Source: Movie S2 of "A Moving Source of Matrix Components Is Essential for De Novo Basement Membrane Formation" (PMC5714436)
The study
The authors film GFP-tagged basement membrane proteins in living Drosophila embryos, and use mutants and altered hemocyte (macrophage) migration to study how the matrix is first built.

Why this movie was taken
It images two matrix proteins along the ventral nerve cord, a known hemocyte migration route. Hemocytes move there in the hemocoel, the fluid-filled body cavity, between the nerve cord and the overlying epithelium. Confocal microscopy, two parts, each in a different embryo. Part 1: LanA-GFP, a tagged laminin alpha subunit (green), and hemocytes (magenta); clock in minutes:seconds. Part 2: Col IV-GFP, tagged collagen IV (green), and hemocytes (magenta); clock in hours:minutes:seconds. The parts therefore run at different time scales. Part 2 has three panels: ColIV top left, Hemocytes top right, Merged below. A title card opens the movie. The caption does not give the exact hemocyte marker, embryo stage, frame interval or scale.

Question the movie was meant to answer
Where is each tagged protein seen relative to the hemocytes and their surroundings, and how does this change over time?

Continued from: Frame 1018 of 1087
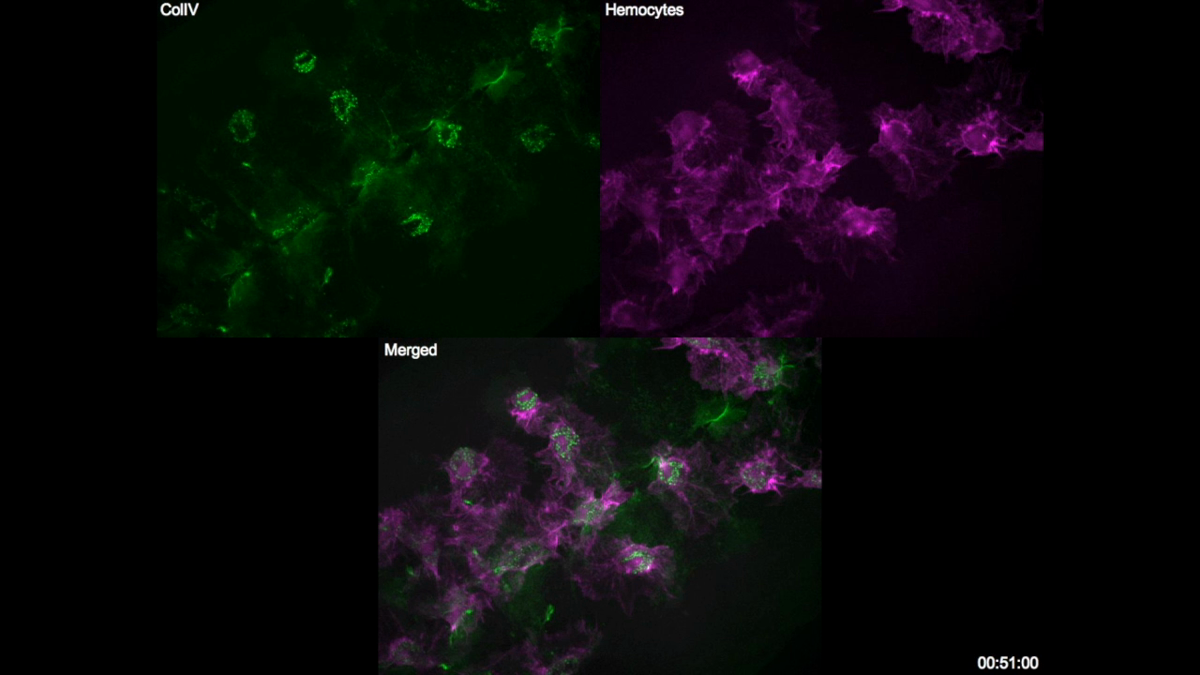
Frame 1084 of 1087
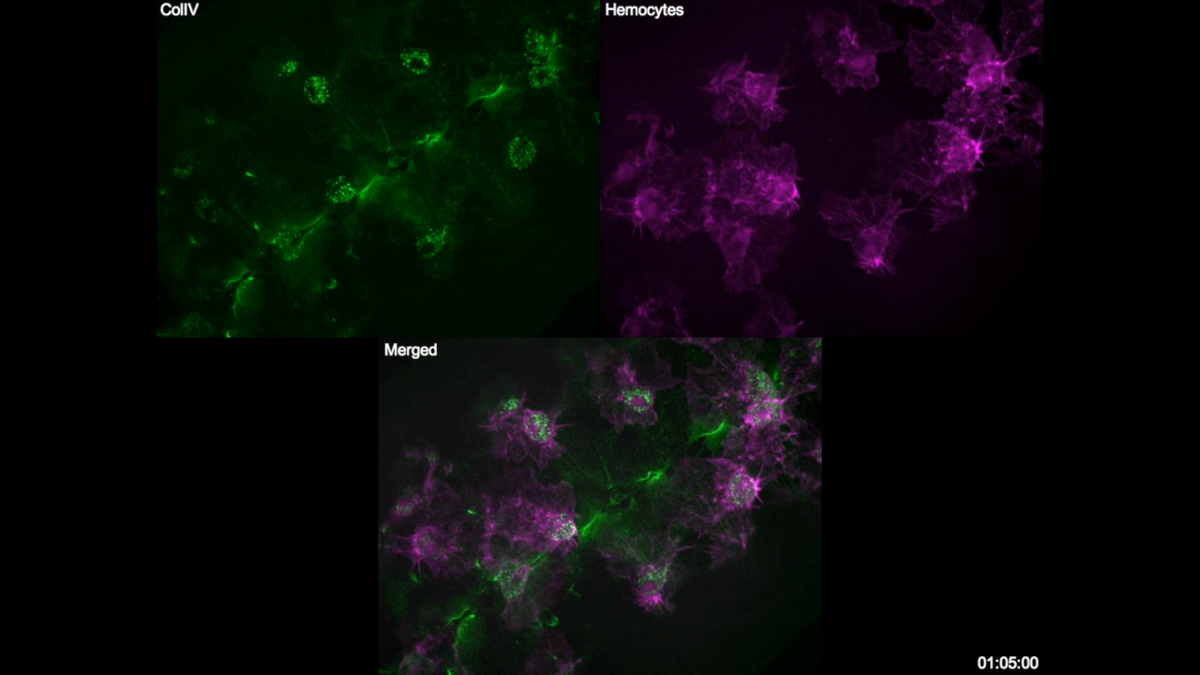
Hemocytes leave much of the central midline for the flanks, uncovering extracellular collagen IV. The cell covering one streak at 51:00 carries its Col IV-GFP puncta away by about 60:00, while the streak stays. By 63:00 to 65:00, streaks and diffuse patches form a broken line along the midline with little hemocyte signal over much of it, probably bound collagen plus soluble protein in the nerve cord channels.

This is more than uncovering. Measured only where no hemocyte lies, the haze beside the midline has risen to about 2.5 times its starting level above tissue background, and the star-shaped patch to about 1.6 times, while ground far out on one side has not changed. The cord has meanwhile shortened by about 12%, too little to concentrate existing collagen that much, so matrix is probably accumulating over the cord.

Two hemocytes overlapping near the midline at 58:00 separate by 63:00. One stretches toward a flank neighbour, then parts from it by 65:00, again consistent with contact repulsion.

Thin threads also cross the flanks, without an obvious trail behind any single cell. Across both parts, hemocytes displace soluble-looking laminin and collagen IV while finer bound matrix becomes more prominent. Release into fluid and thin local deposition could both contribute; the proteins' source is not demonstrated here.

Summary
Hemocytes patrol the hemocoel over the ventral nerve cord, spreading thin lamellae, meeting and parting, while matrix proteins fill and line the space around them. In the laminin embryo (0 to 27 min), LanA-GFP is mostly extracellular from the start. Pools mould around thick cell bodies within tens of seconds and change back when cells leave, as at the lateral ring that collapses by 26:00. This fits soluble laminin displaced in hemocoel fluid. From about 12 min, fine LanA on the flanks becomes dense, parallel streaks across the cord. In the collagen IV embryo (0 to 65 min), Col IV-GFP also forms puncta that travel inside hemocytes, probably secretory cargo. Haze disappears as cells crowd in at 42 to 44 min and returns by 47 to 51 min, around a streak that stays, probably at one of the channels through the cord. Extracellular collagen rises over the cord, even where no cell lies. In both embryos the cord shortens by about a tenth, consistent with early condensation.

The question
The movie answers this partly. LanA-GFP lies mainly between and around hemocytes (frames 205, 259, 547), whereas Col IV-GFP lies both in puncta within hemocytes and outside them in midline streaks, haze and fine flank threads (frames 760, 913, 1084). Over time pools reshape around cells, puncta travel with cells, laminin streaks become denser (frames 424 to 655), and cell-free Col IV near the midline rises to about 1.6 to 2.5 times its starting level above background (frames 760 to 1084). No single cell leaves a bright trail, but thin deposition is not excluded: in other work hemocytes deposit laminin in streaks (PMC5695906), and a lattice light-sheet movie of this study marks collagen they newly deposit. In another of its movies, with hemocytes held near the head by Pvf2, laminin still spreads along the cord while collagen IV stays mostly near them. Laminin spread therefore need not follow hemocytes, whereas collagen IV depends on their dispersal. This movie alone shows neither source nor solubility.

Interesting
1. Hemocyte Col IV-GFP puncta brighten: the top 5% of in-cell signal gains more than half above background in 65 min, while the hemocyte marker does not. Cells are probably raising collagen production, though engulfed matrix or focus could contribute. Confidence is moderate. Per-cell quantification through depth, with ER, Golgi and endosome markers, would test this.

2. Laminin streaks align across the cord as it shortens along its axis. Deposition by crossing hemocytes, or wrinkling of an existing film, could explain this; both are guesses. Photobleaching a flank and watching whether streaks return only where cells pass, and imaging embryos whose cord cannot condense, would separate them.

3. Thick cell bodies exclude LanA-GFP while thin lamellae do not, so hemocyte traffic may stir matrix protein through the hemocoel. I am fairly confident of displacement, but not that it aids transport. An injected inert fluorescent dextran should show the same gaps; photobleaching would separate mobile pools from bound streaks.

